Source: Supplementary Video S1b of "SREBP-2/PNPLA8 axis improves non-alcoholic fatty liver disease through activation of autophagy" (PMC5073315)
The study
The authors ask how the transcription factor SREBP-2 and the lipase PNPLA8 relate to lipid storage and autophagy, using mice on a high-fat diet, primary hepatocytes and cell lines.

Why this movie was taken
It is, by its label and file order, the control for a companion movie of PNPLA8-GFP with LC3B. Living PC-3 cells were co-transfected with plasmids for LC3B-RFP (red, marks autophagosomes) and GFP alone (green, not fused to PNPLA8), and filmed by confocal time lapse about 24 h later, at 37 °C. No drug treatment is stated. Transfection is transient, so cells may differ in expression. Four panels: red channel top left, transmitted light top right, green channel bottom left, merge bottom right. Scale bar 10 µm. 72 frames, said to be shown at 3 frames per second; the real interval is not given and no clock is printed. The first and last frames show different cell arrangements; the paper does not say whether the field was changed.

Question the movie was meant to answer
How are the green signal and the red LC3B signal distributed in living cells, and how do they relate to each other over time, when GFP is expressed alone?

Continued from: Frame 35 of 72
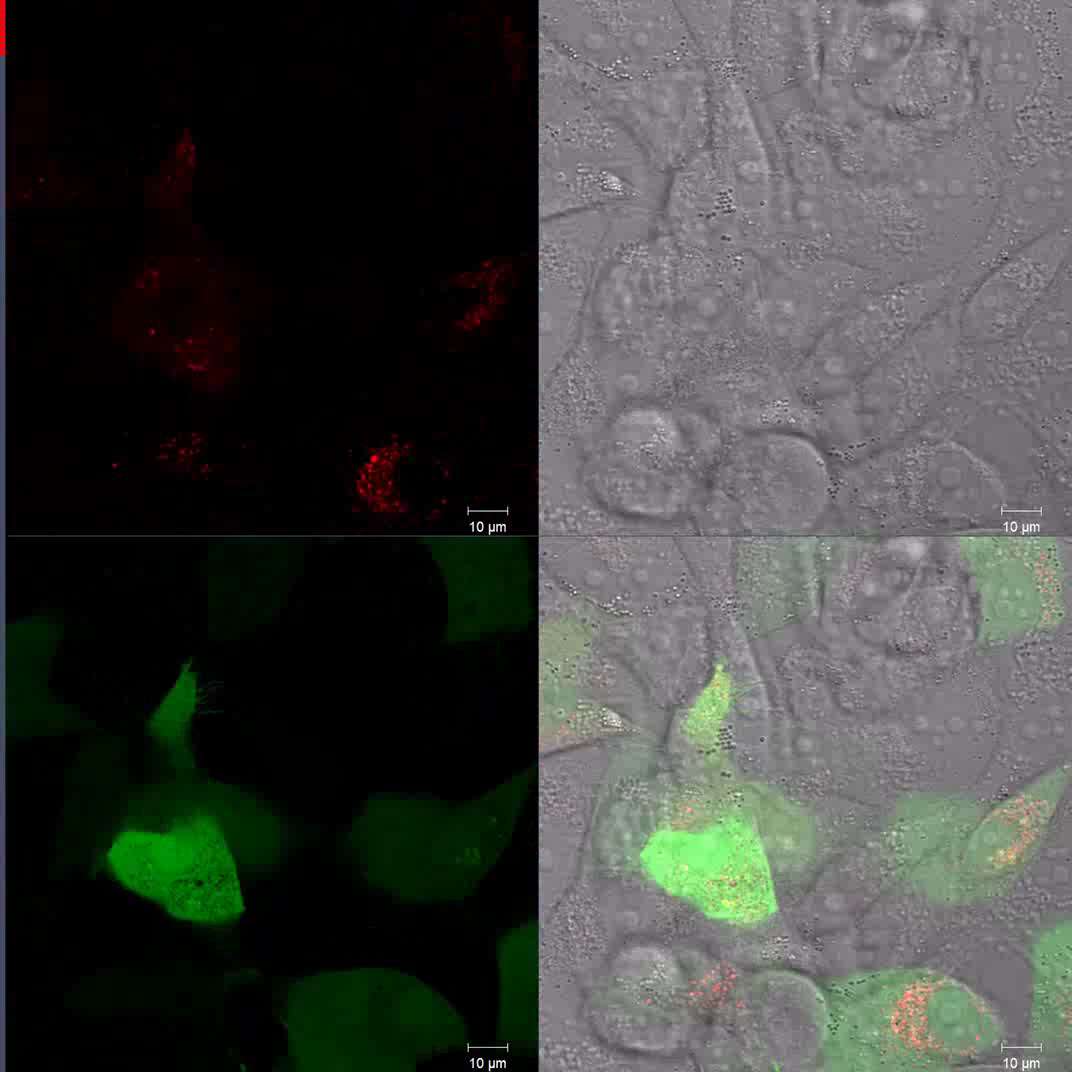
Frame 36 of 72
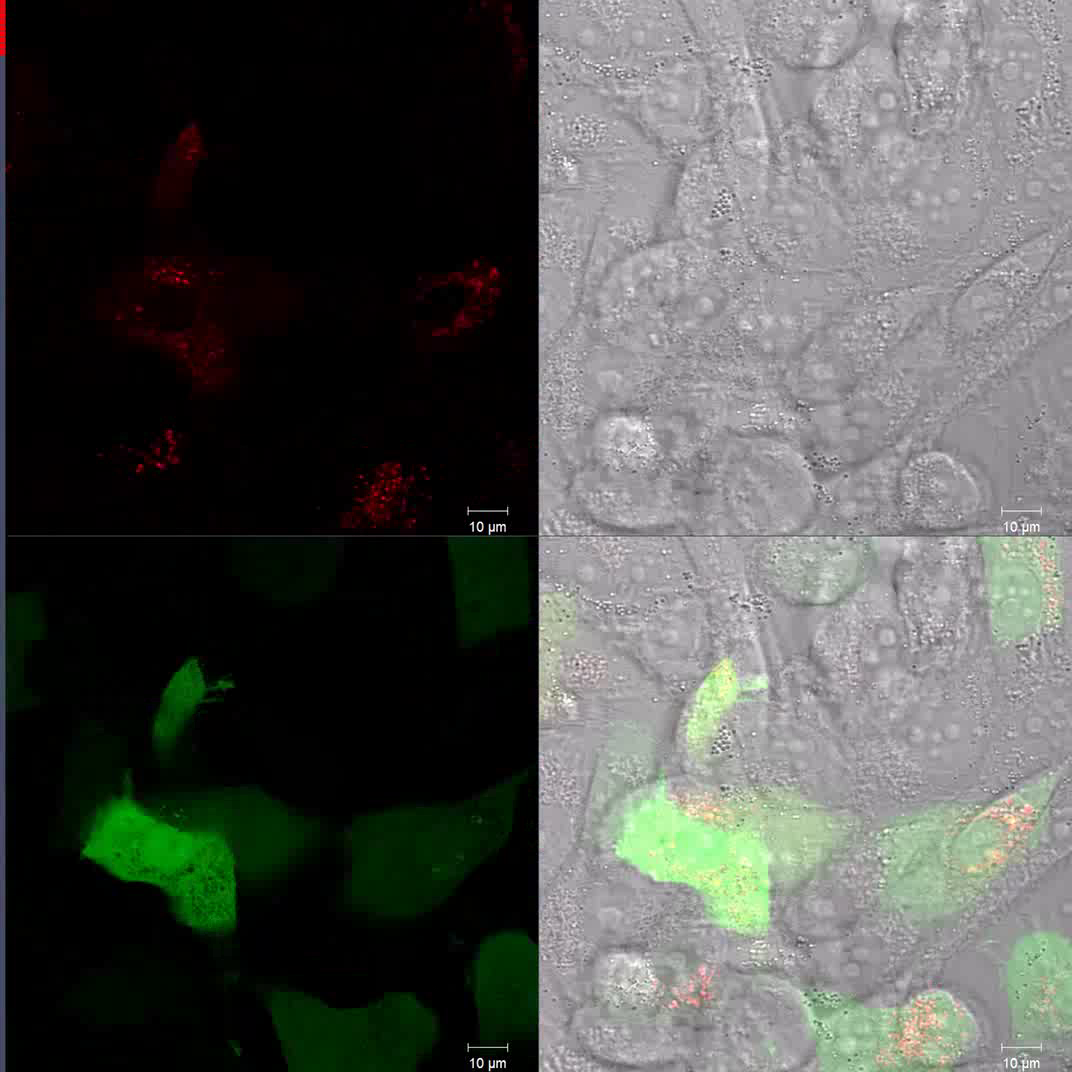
The upper bright cell turns its fine side threads into fewer, thicker projections that GFP fills for several micrometres. This weakens my earlier preference for retraction fibres: actin-driven protrusion toward the neighbouring cell now fits at least as well, although fibres could also have merged. LC3B-RFP is not evident in the projections, consistent with thin cell edges holding few autophagic vesicles.

The brightest cell bends, hollowing its lower margin and sending up a short spike. Its nucleus now separates the reporters clearly, filled by GFP but dark in LC3B-RFP. A compact LC3B cluster lies just beyond its sharp border, within the dim halo, so those puncta probably belong to the overlapping neighbour, partly resolving the earlier ambiguity.

LC3B puncta partly encircle the nucleus of the right-edge cell, where a few GFP specks persist. The lower-right cell rounds up and its LC3B crescent becomes a broader clump, while GFP stays smooth: vesicles rearrange without drawing GFP along.

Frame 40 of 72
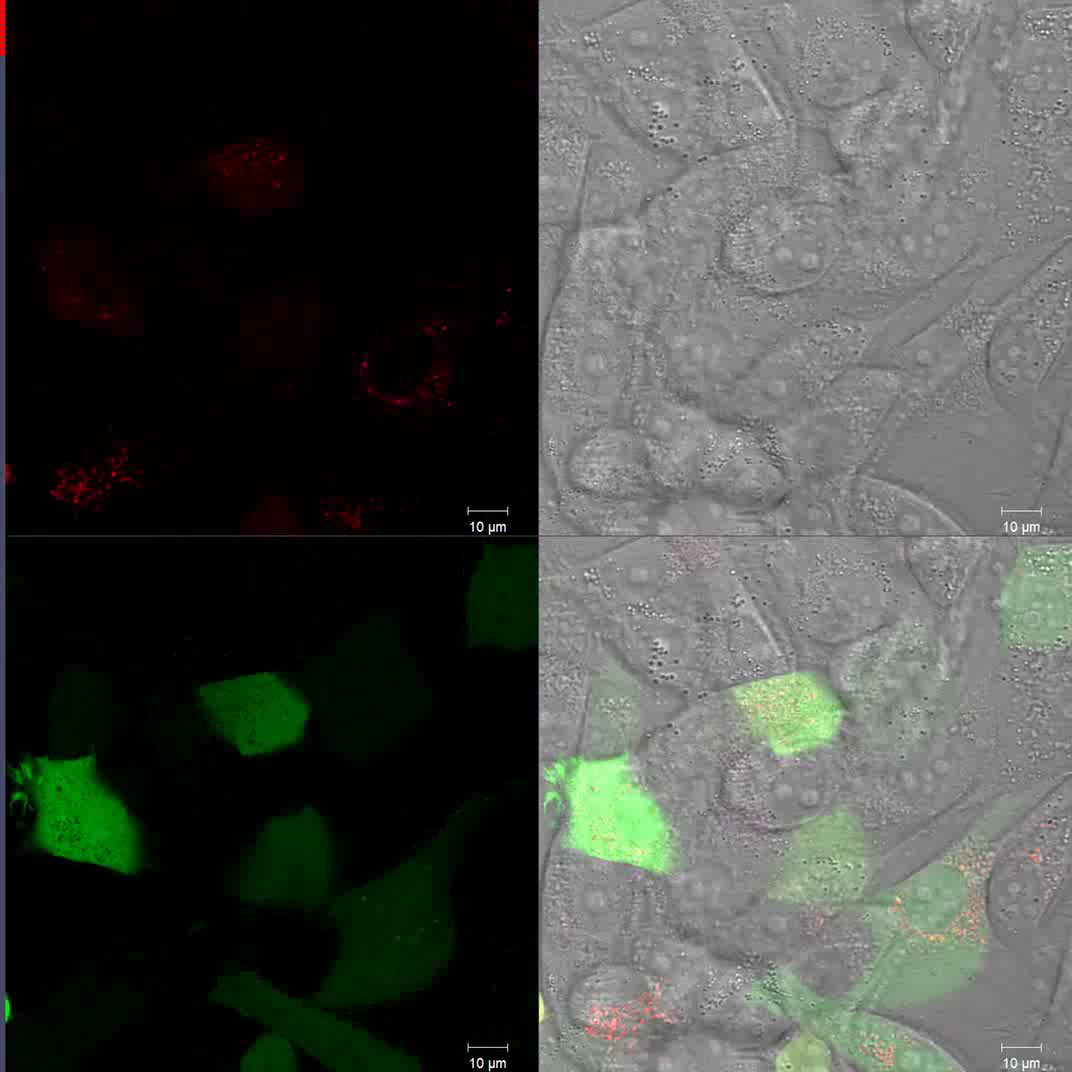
The brightest cell completes a migration step: its rear is drawn into a thin tail, which stays stretched for several frames and then is abruptly gone, leaving a compact body with a spiky margin on the side it is moving toward. Front protrusion with actomyosin pulling the tail off its adhesions would explain this, though tail breakage or loss of focus is possible. The upper bright cell withdraws its projections, rounds up, briefly puts out new spikes and spreads into a polygon, bringing LC3B-RFP puncta into view amid smooth GFP.

The dim halo separates as a distinct GFP-faint cell, so it was an overlapping neighbour. It carries mostly diffuse LC3B-RFP and no obvious dense cluster, which weakens my assignment of the border puncta to it.

The right-edge cell's LC3B puncta now ring a GFP-filled nucleus; its few GFP specks persist but do not copy that ring. The lower-left cell's LC3B cluster broadens without matching GFP, so the two reporters remain largely independent.

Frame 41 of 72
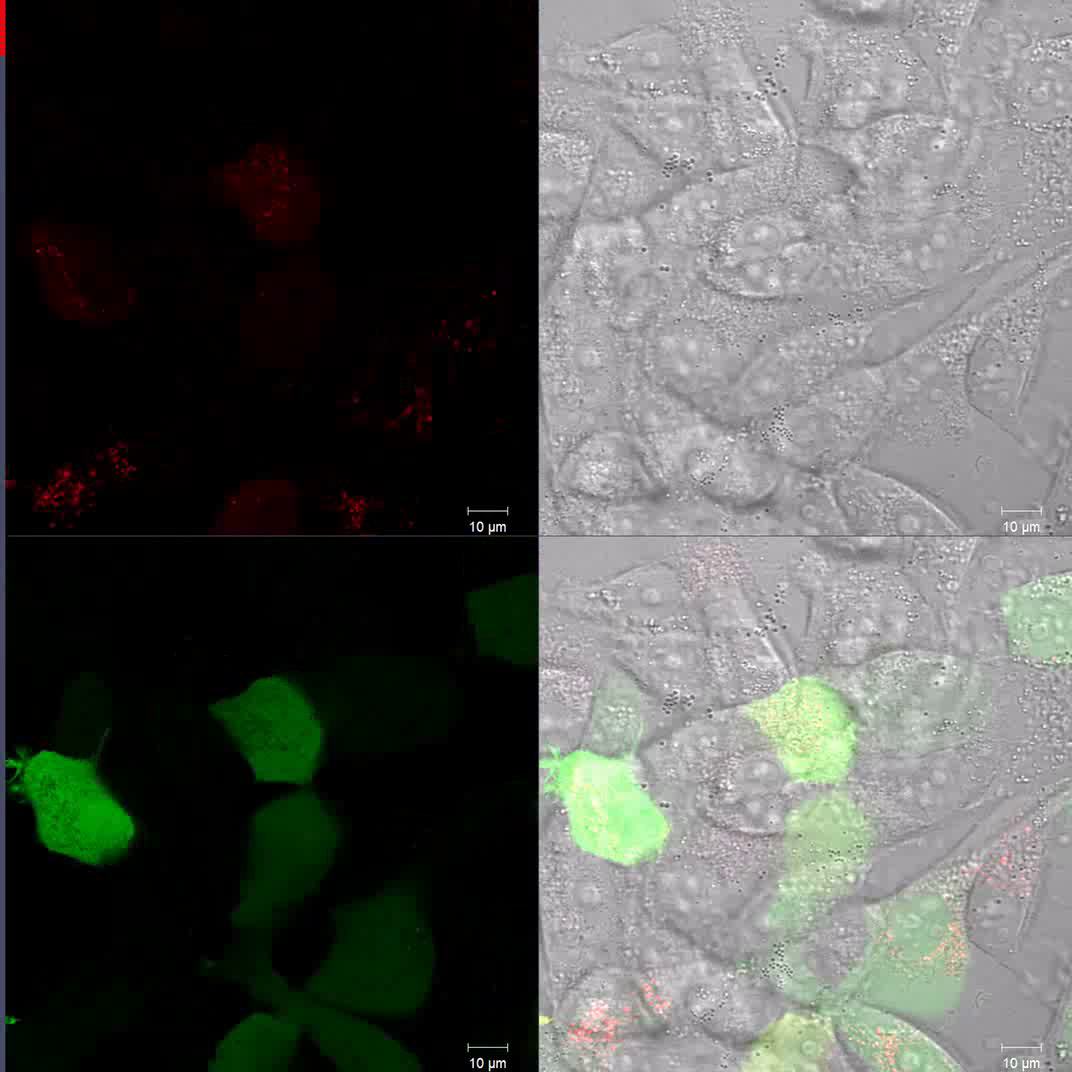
The right-edge cell shortens and redistributes its autophagic vesicles. Its long upper process is lost from view, and the LC3B-RFP ring around the nucleus opens into a patch mainly on one side. Cell contraction with microtubule-based transport could do this, as could a change of focal plane. GFP stays mostly smooth without following the patch, and its earlier specks are reduced to one weak one on an LC3B punctum, so that exception is fading rather than spreading.

The brightest cell pulls in its upper corner, leaving a thin GFP-filled thread where the corner had been. Here a retraction fibre, still held by adhesions, fits better than new protrusion. LC3B puncta now form a loose line along the cell's spiky side.

The upper bright cell shifts toward the dimmer GFP cell below, keeping its puncta grouped amid smooth GFP. The lower-left LC3B cluster spreads into two groups, and puncta become more visible in the GFP-poor neighbour at the right: LC3B structures clearly form without detectable GFP.

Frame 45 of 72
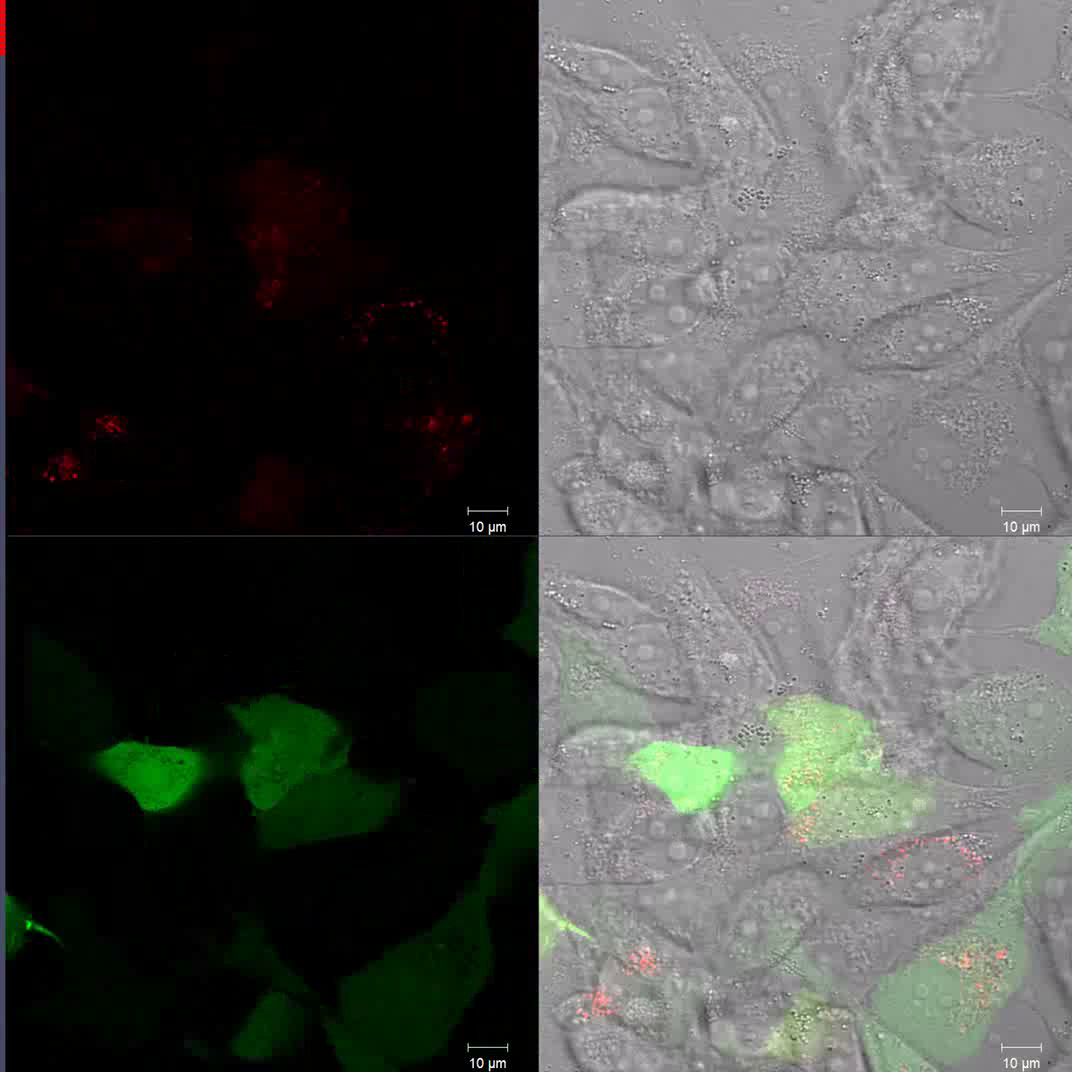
The brightest cell reverses direction: after crawling one way it narrows into a spindle, reaches back toward the upper bright cell, then pulls in its old spiky front to become compact, its centre moving almost 20 µm the other way. The spikes, formed while that side was leading, now lie at the rear, so they probably serve as retraction fibres until they are drawn in. Such a switch means the cell has exchanged front and rear, as expected when Rac-driven protrusion and actomyosin contraction swap ends, though neither is labelled here. The dimmer GFP cell loses its lower process from view and spreads sideways while the upper bright cell presses against it and extends a lobe along it. LC3B-RFP puncta gather near this shared border, where overlap makes their owner uncertain.

The GFP-poor neighbour gives the cleanest result: its LC3B puncta rearrange from a loose patch into an arc around the nucleus, probably along microtubules, with no detectable GFP. In the lower-right GFP cell, the puncta bunch and then loosen while GFP stays smooth apart from one or two weak specks on LC3B dots. The lower-left clusters compact into two clumps, again without matching GFP. LC3B organisation thus still changes largely independently of GFP.

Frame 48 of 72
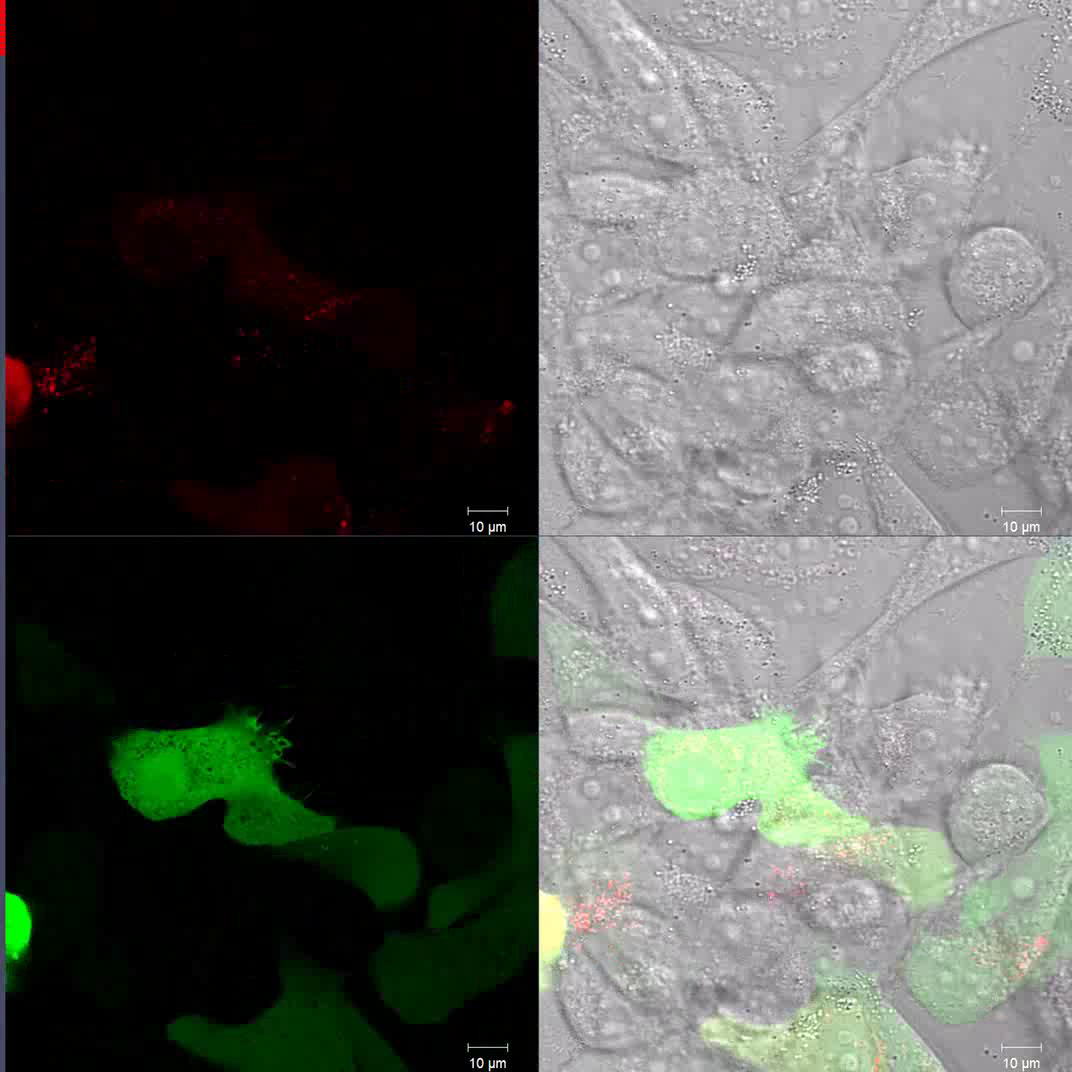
The brightest cell turns its approach into a spread over or against the upper bright cell: a process bridges the gap, the front broadens, and the nucleus lags while the rear corner is pulled in. Fine GFP-filled spikes now crown the advancing side, so filopodia probably explain these better than retraction fibres. The contacted cell narrows and shifts, and the dimmer cell beyond becomes a rounded lobe on a thin neck. The LC3B-RFP puncta from their disputed border travel with that neck, so they more likely belong to the dimmer cell. GFP does not form a matching cluster, but a few small specks, about half as bright again as the cytoplasm, lie on or beside some of these puncta: another limited exception, as in the right-edge cell before.

A faint-GFP cell at the right rounds up late, possibly entering mitosis, though detachment or injury could look similar. The GFP-poor neighbour also becomes compact, and its LC3B arc collapses to a loose group on one side. At the left edge, a very bright cell enters with both reporters diffuse: strong overlap from co-expression alone. Beside it, the lower-left LC3B clumps merge and then fan out without matching GFP.

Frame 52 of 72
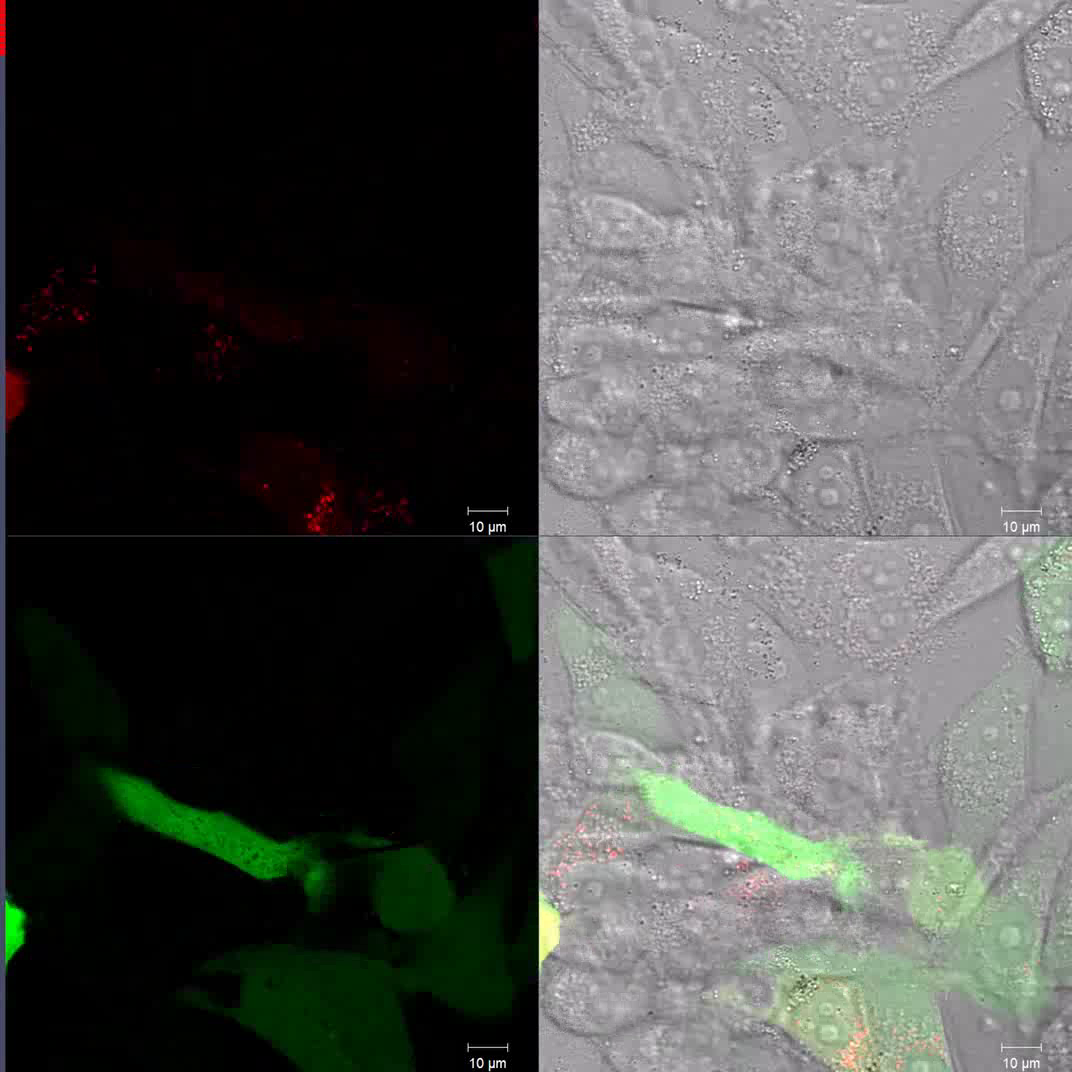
The brightest cell gives up its broad front and becomes a narrow spindle over these frames. Its crown of spikes is largely gone at the first step, so that spread was brief; side retraction by actomyosin, or squeezing between neighbours, could narrow it. The contacted cell dwindles to a small lobe with thin GFP-filled wisps, probably partly covered or out of focus. The dimmer cell loses its neck and rounds into a disc. The neck's LC3B-RFP puncta brighten once, with a clear GFP focus on the brightest of them, more than twice its surroundings, and then both vanish. The loss is too closely tied to this shape change to indicate degradation, but the shared spot shows that GFP and LC3B can coincide without PNPLA8.

The rounded cell at the right flattens again with its nucleus and nucleoli visible and no division seen, so my mitosis suggestion is weakened and lethal injury is unlikely.

In the bottom GFP cell, LC3B puncta build into a bright cluster beside the nucleus, with a second group in the adjoining cell. Vesicle gathering, new autophagosomes or movement into view could explain this; GFP stays mostly smooth, with only an occasional small speck on the cluster. The GFP-poor neighbour's puncta also become more evident without matching GFP.

